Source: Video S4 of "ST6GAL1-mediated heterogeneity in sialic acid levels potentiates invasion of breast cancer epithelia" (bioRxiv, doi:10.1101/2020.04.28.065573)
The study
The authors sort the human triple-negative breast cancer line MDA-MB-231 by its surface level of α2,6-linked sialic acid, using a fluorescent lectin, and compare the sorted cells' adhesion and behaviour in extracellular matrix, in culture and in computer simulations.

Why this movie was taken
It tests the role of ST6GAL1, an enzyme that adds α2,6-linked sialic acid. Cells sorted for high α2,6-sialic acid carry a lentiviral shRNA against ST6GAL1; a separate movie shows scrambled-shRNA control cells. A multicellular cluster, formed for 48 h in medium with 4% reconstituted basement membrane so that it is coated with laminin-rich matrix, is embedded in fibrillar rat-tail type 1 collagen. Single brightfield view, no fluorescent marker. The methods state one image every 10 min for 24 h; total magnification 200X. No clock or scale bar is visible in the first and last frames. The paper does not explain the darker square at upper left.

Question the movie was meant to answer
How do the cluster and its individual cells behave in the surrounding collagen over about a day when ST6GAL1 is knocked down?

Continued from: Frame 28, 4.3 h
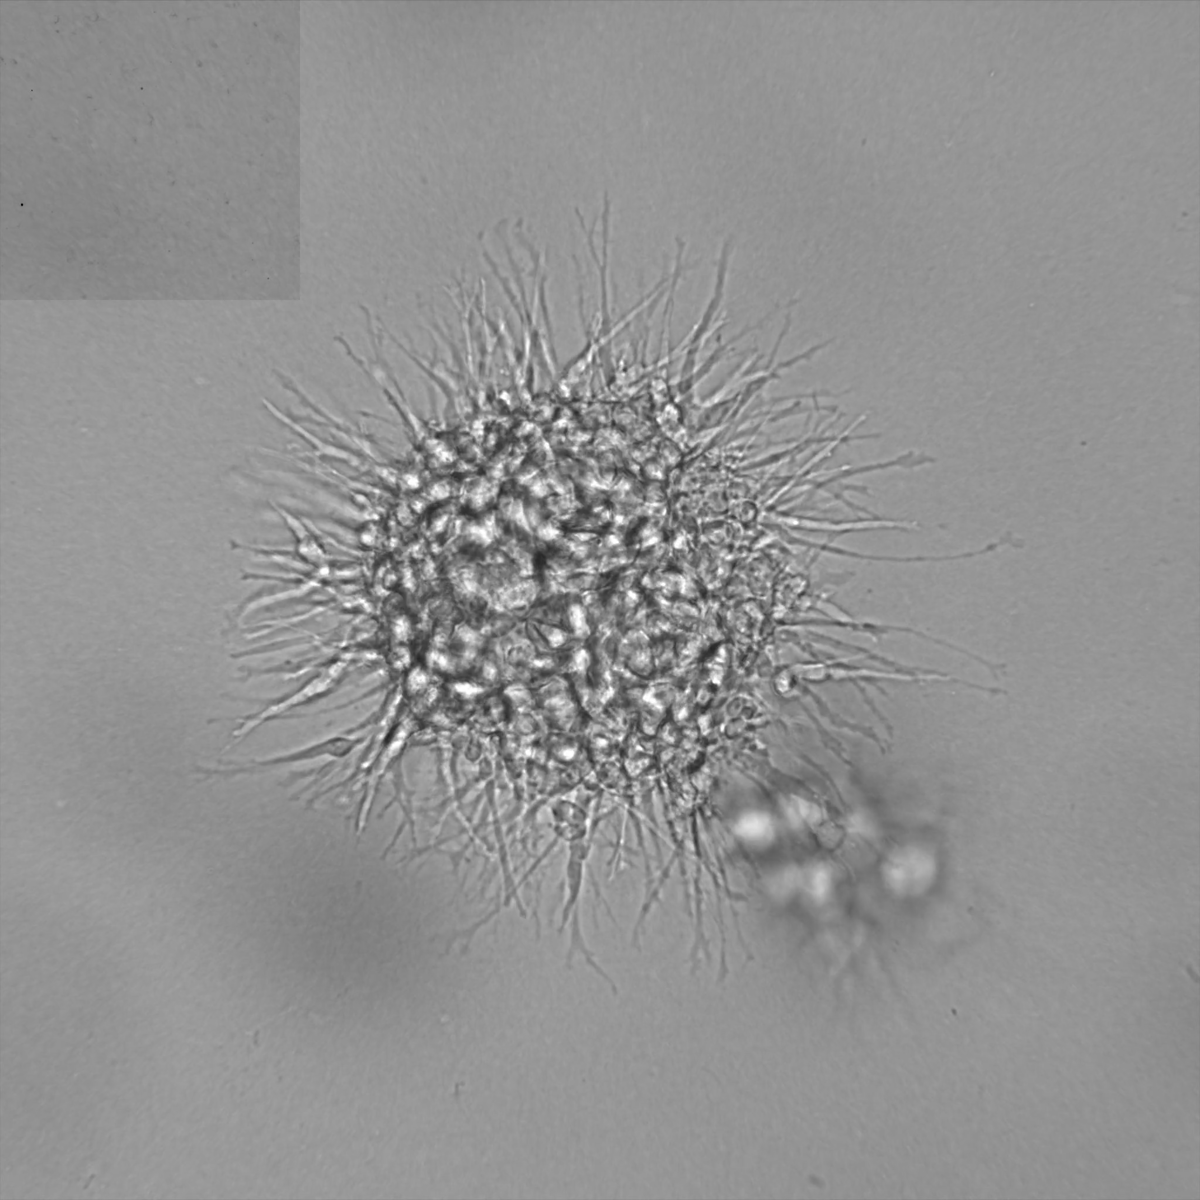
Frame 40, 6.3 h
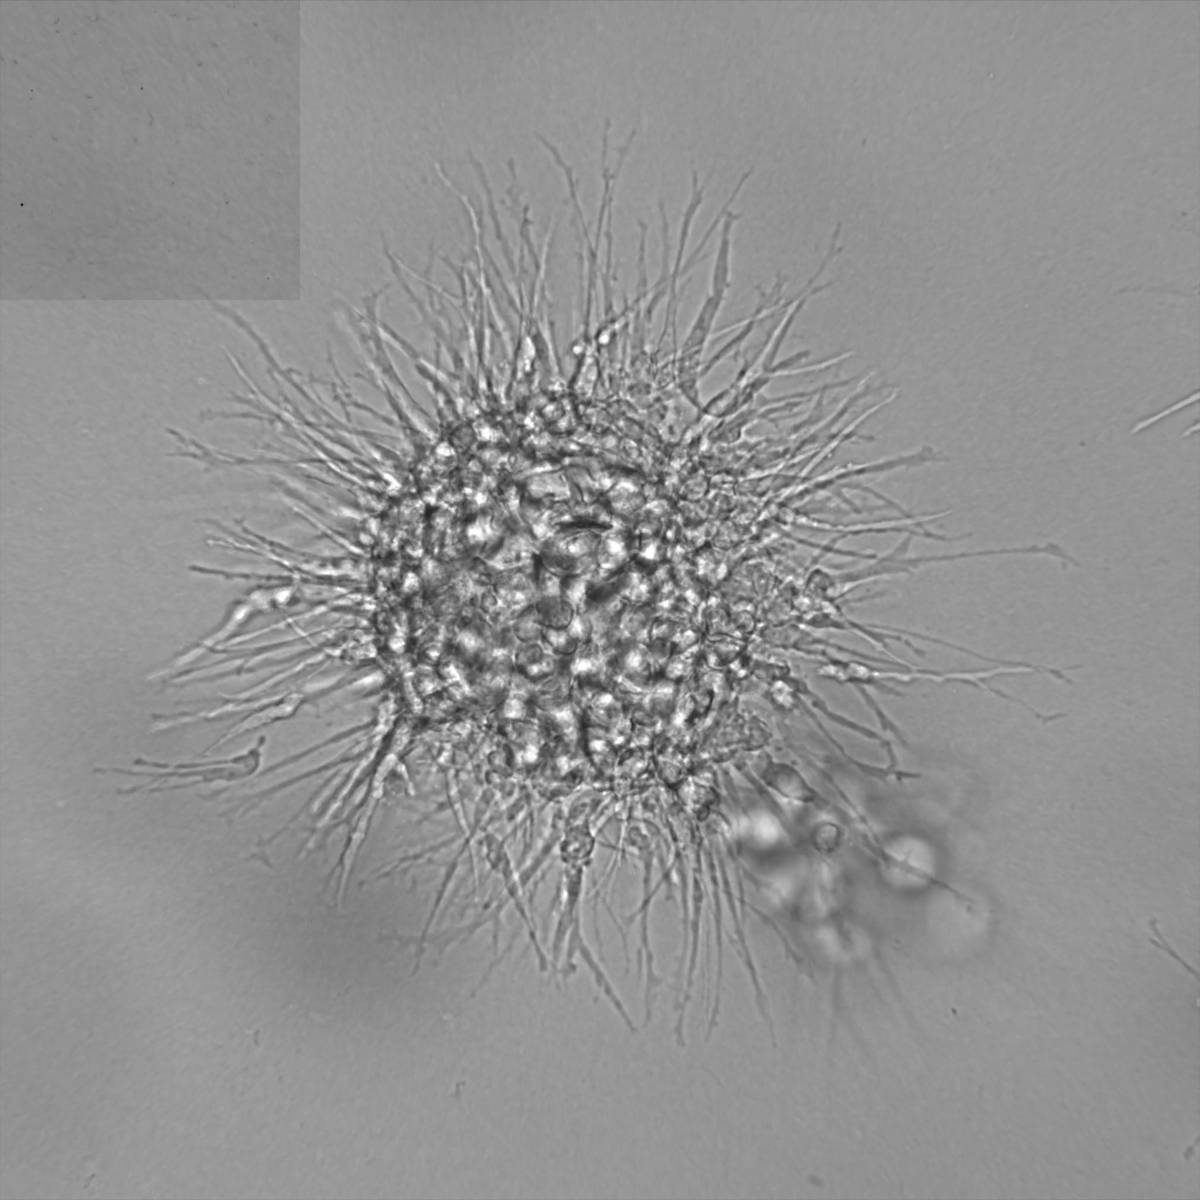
The first cell now appears to have left the cluster. On the flank away from the neighbouring clump, one of the spindle-shaped bodies advances about two to three cell diameters along its own arm. By 6.3 h it has a branched front, a blunt, hooked rear and clear collagen behind it, though a fine or out-of-focus tether could remain. This is the polarity of mesenchymal single-cell migration: integrin grips hold at the front, while actomyosin contraction and adhesion release probably bring the rear along.

Other bodies also move outward on their arms, but the forked-arm cell advances only about one diameter. Exit is therefore uneven, perhaps limited by nuclear squeezing or release from neighbours. Tips advance roughly two diameters around most of the rim, while the main mass barely changes width, so most cells remain inside. On the clump side, some surface cells bulge out and look more loosely packed.

Arms also enter from beyond the view, so cells elsewhere in the gel are probably invading too. Knockdown cells can evidently complete exit; whether more or fewer do so needs the control.

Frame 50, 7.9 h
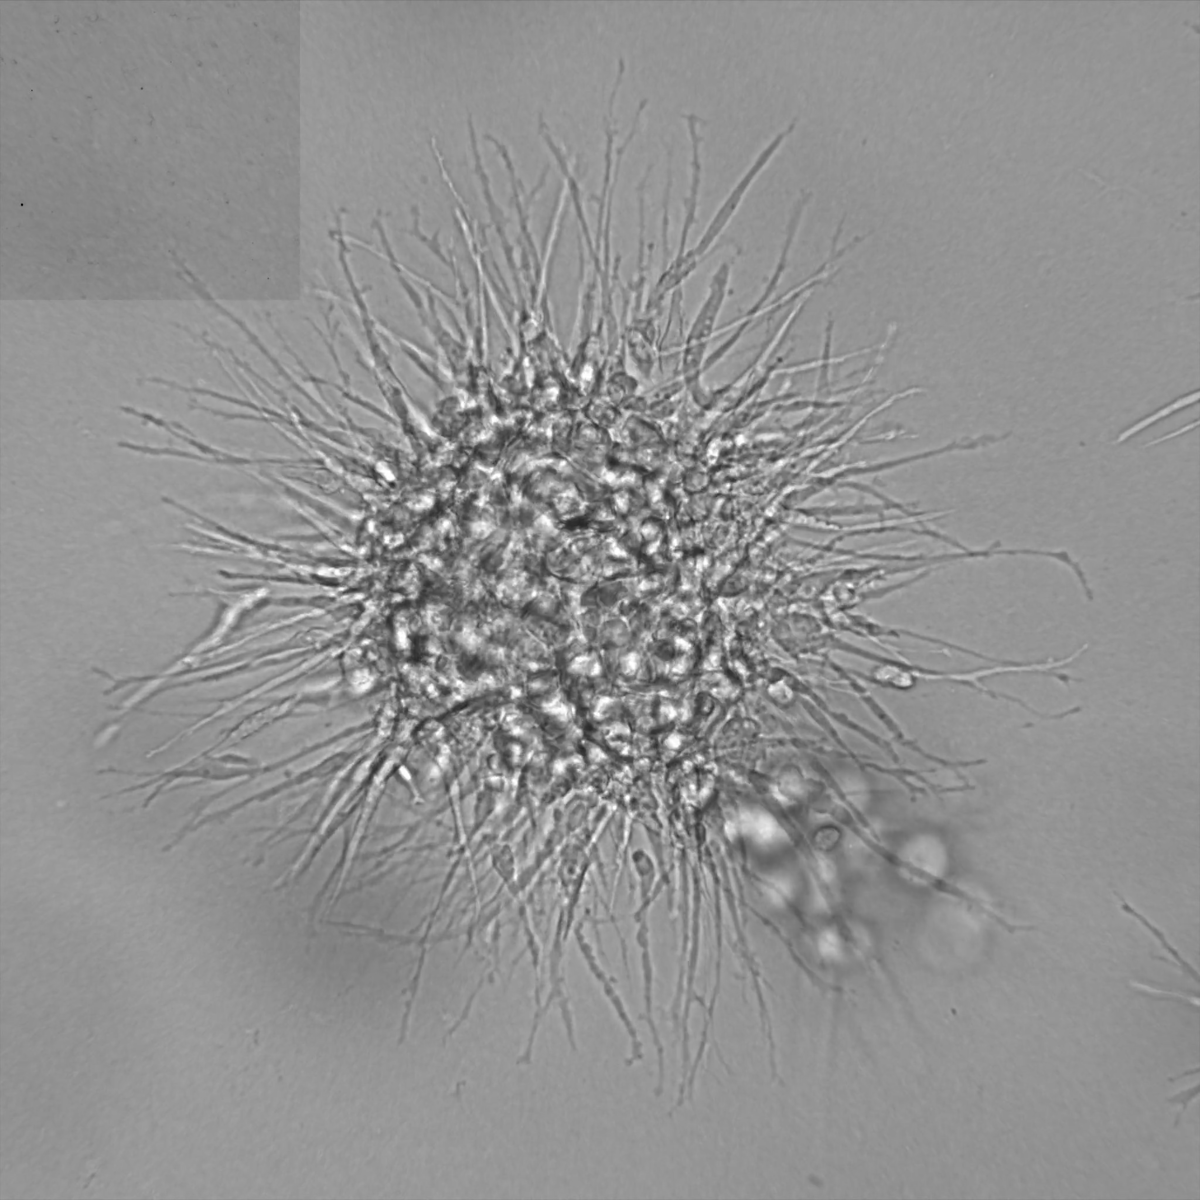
More surface cells are now following their protrusions, but without one steady wave of exit. On the side toward the neighbouring clump, several oval bodies sit in their arms beyond the rim, and opposite the clump a long spindle cell reaches well outside it. The forked-arm cell's body advances about one diameter and becomes compact while its fork stays nearly in place. That fits actomyosin pulling the body toward anchored front adhesions, probably after the rear loosens.

The first cell to exit has nearly stalled: its front gains no ground, its body shifts less than a diameter, and its hooked rear smooths out. Arms now surround that rear, so my claim that it had left cannot be confirmed.

Elsewhere many tips gain one to two diameters. One long arm bends sharply at its end, perhaps following a fibre. The main mass widens only slightly, but its edge looks looser, suggesting surface cells are loosening from neighbours. Knockdown cells keep invading, though mostly still attached.

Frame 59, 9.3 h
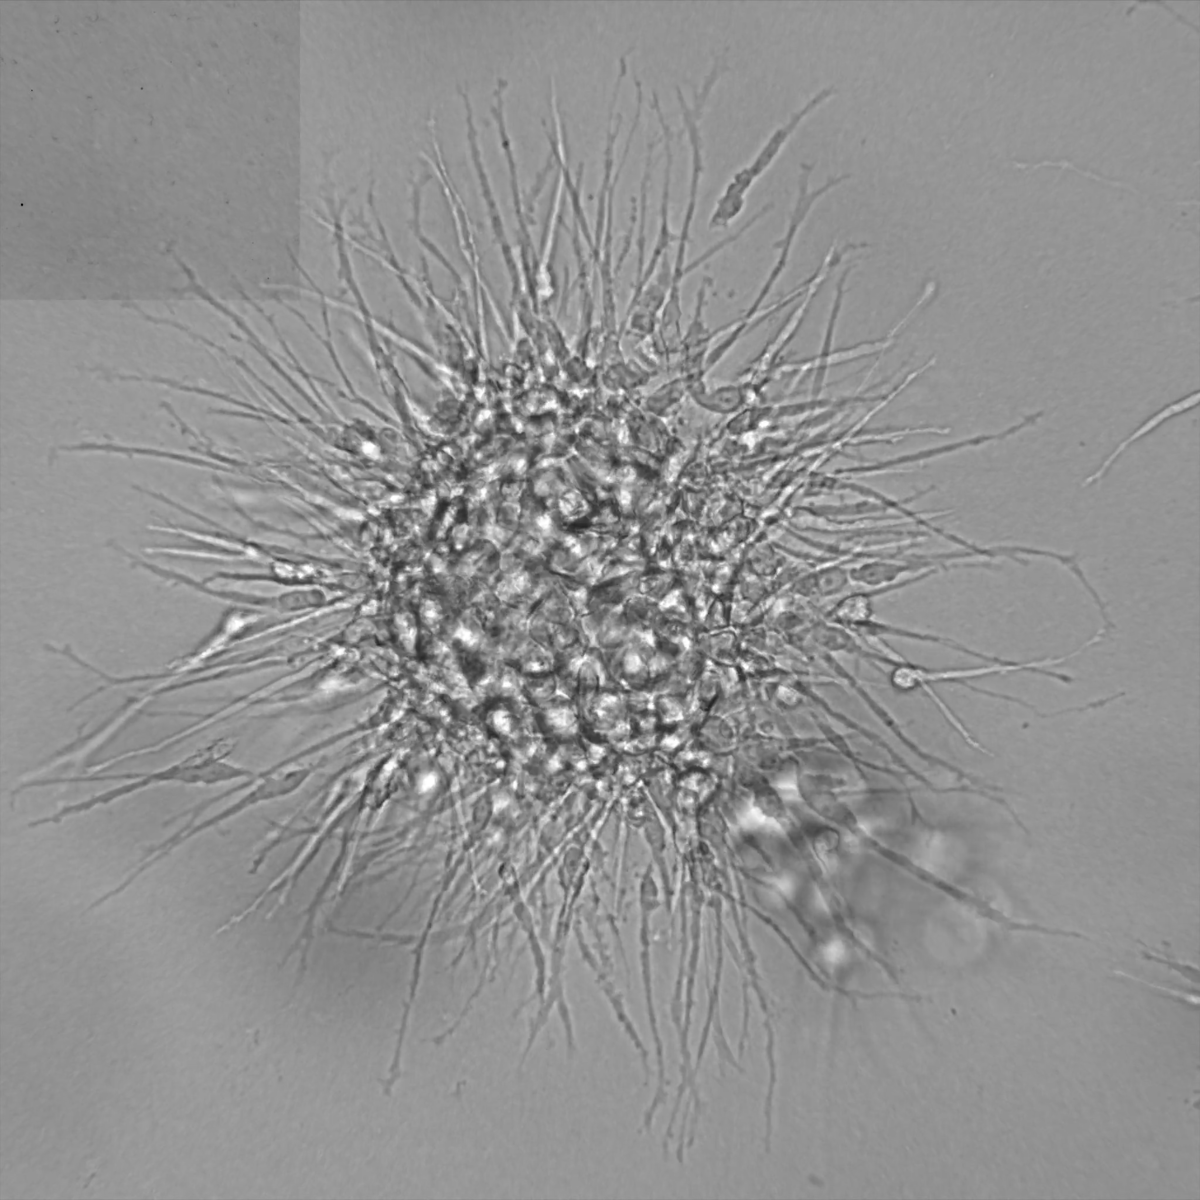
One surface cell now makes a clear single-cell exit, the best evidence so far that knockdown cells can complete detachment. On the flank opposite the clump, a long spindle cell keeps its front pointed outward while its rear, still among the arms at 7.9 h, draws in mainly after about 8.4 h, leaving clear collagen behind it by 9.3 h. The rear gains more ground than the front and the cell shortens, as expected if adhesions release at the back while actomyosin pulls against a held front; a fine tether could escape detection.

Exit stays uneven. The forked-arm cell rounds up but barely advances, despite its persistent front. The sharply bent arm curves on until its tip meets one of that cell's branches, at least in projection; this could be contact or a shared fibre track. Other cells lengthen their arms outward, and more bodies sit within them.

Near the departed cell, a small gap opens in the rim, suggesting looser packing, yet the main mass remains intact.

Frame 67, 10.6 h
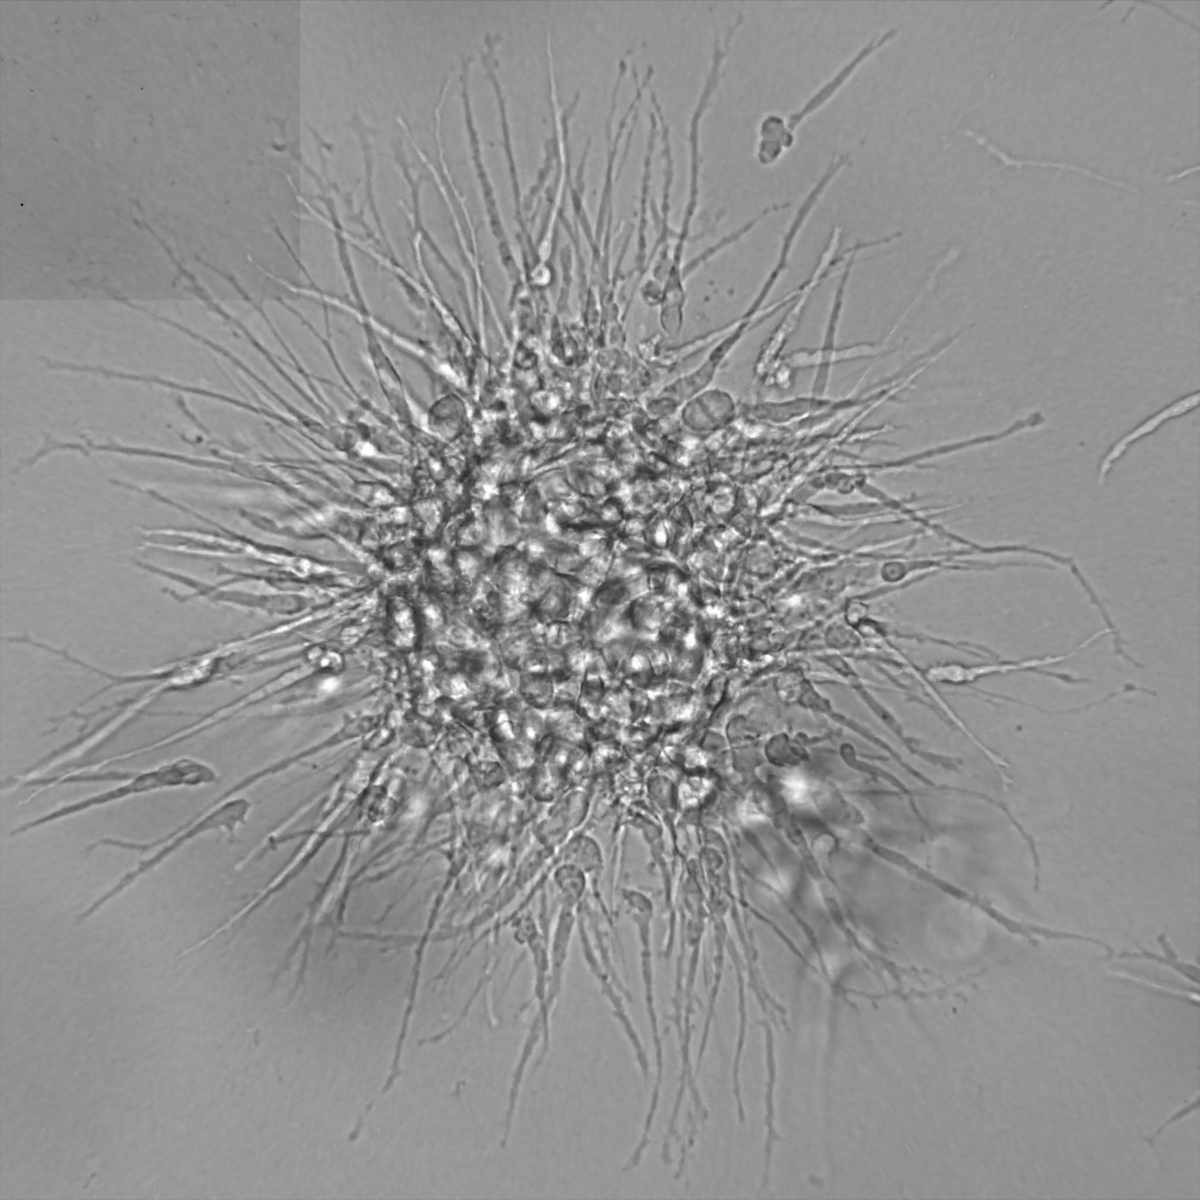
Several surface cells are now letting go at the rear, so single-cell exit is no longer an isolated event. On the flank away from the clump, the first cell's rear has become blunt and lies clear of the surrounding arms, and its neighbour draws in a hooked rear and leaves open collagen behind it. A third cell, on the cluster's lower side, shows a similar hooked rear. Fine tethers could still remain.

The forked-arm cell gets moving again: its round body becomes a spindle and slides about one diameter outward, so its rounding was a pause, perhaps before squeezing between fibres. The spindle cell that left by 9.3 h advances front and rear, then after about 10.1 h its back half gathers into a lobed knot while its front stays extended. Rear contraction or blebbing is likely; early death or division is possible.

A curved rim cell in the gap swells into a large oval with a faint internal seam, possibly mitosis. The main mass persists, with a looser edge.

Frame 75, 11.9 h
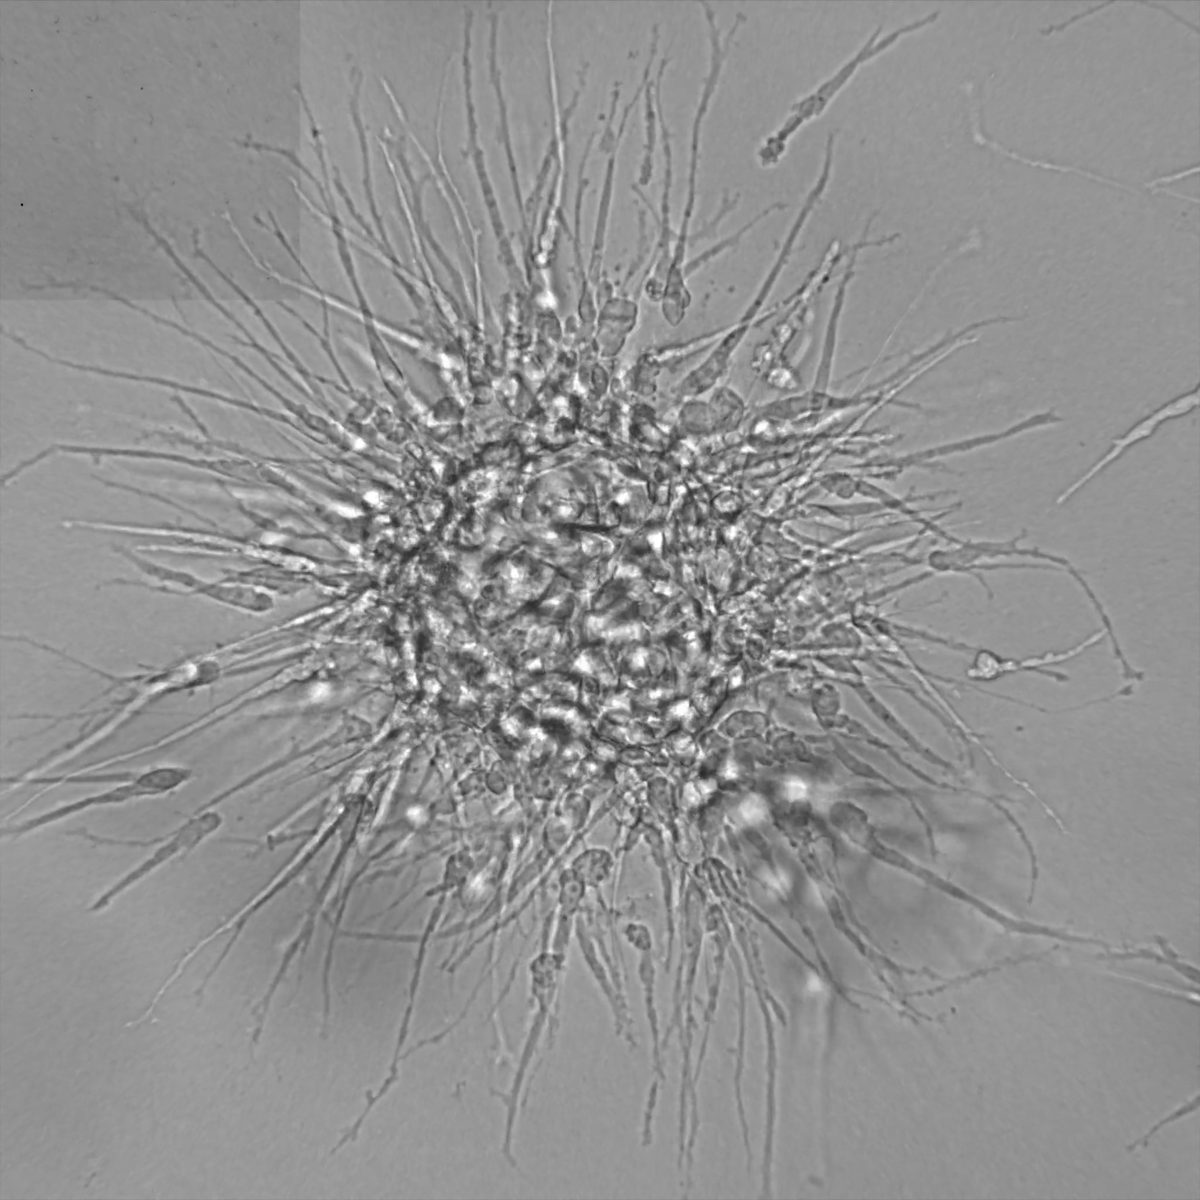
The departing cells are now moving in a contract-then-advance rhythm. The lone spindle cell's lobed knot thins after about 11.1 h: its body becomes a spindle again and its front gains ground, while a small granular tail stays nearly in place. That favours actomyosin squeezing the body forward off a stuck rear, and argues against the death or division I raised.

The forked-arm cell also draws in its rear process and leaves clear collagen behind a rounded body, with its fork largely still, so it now appears detached. The next cell above it slides a body length along its arm. On the flank away from the clump another cell develops a blunt rear, although the two ahead of it advance only slightly.

The large seamed oval at the rim divides. Its single dark bar becomes two parallel bars by 10.8 h, and two round bodies lie side by side by 11.1 h. That is the order expected of a metaphase plate, anaphase and cytokinesis, so the seam was very probably the chromosomes. A second rim cell nearby swells after about 11.3 h and shows its own straight bar from 11.6 h, probably also mitotic. The core persists. Knockdown cells thus keep leaving individually while some at the rim proliferate; their rate still needs the control.

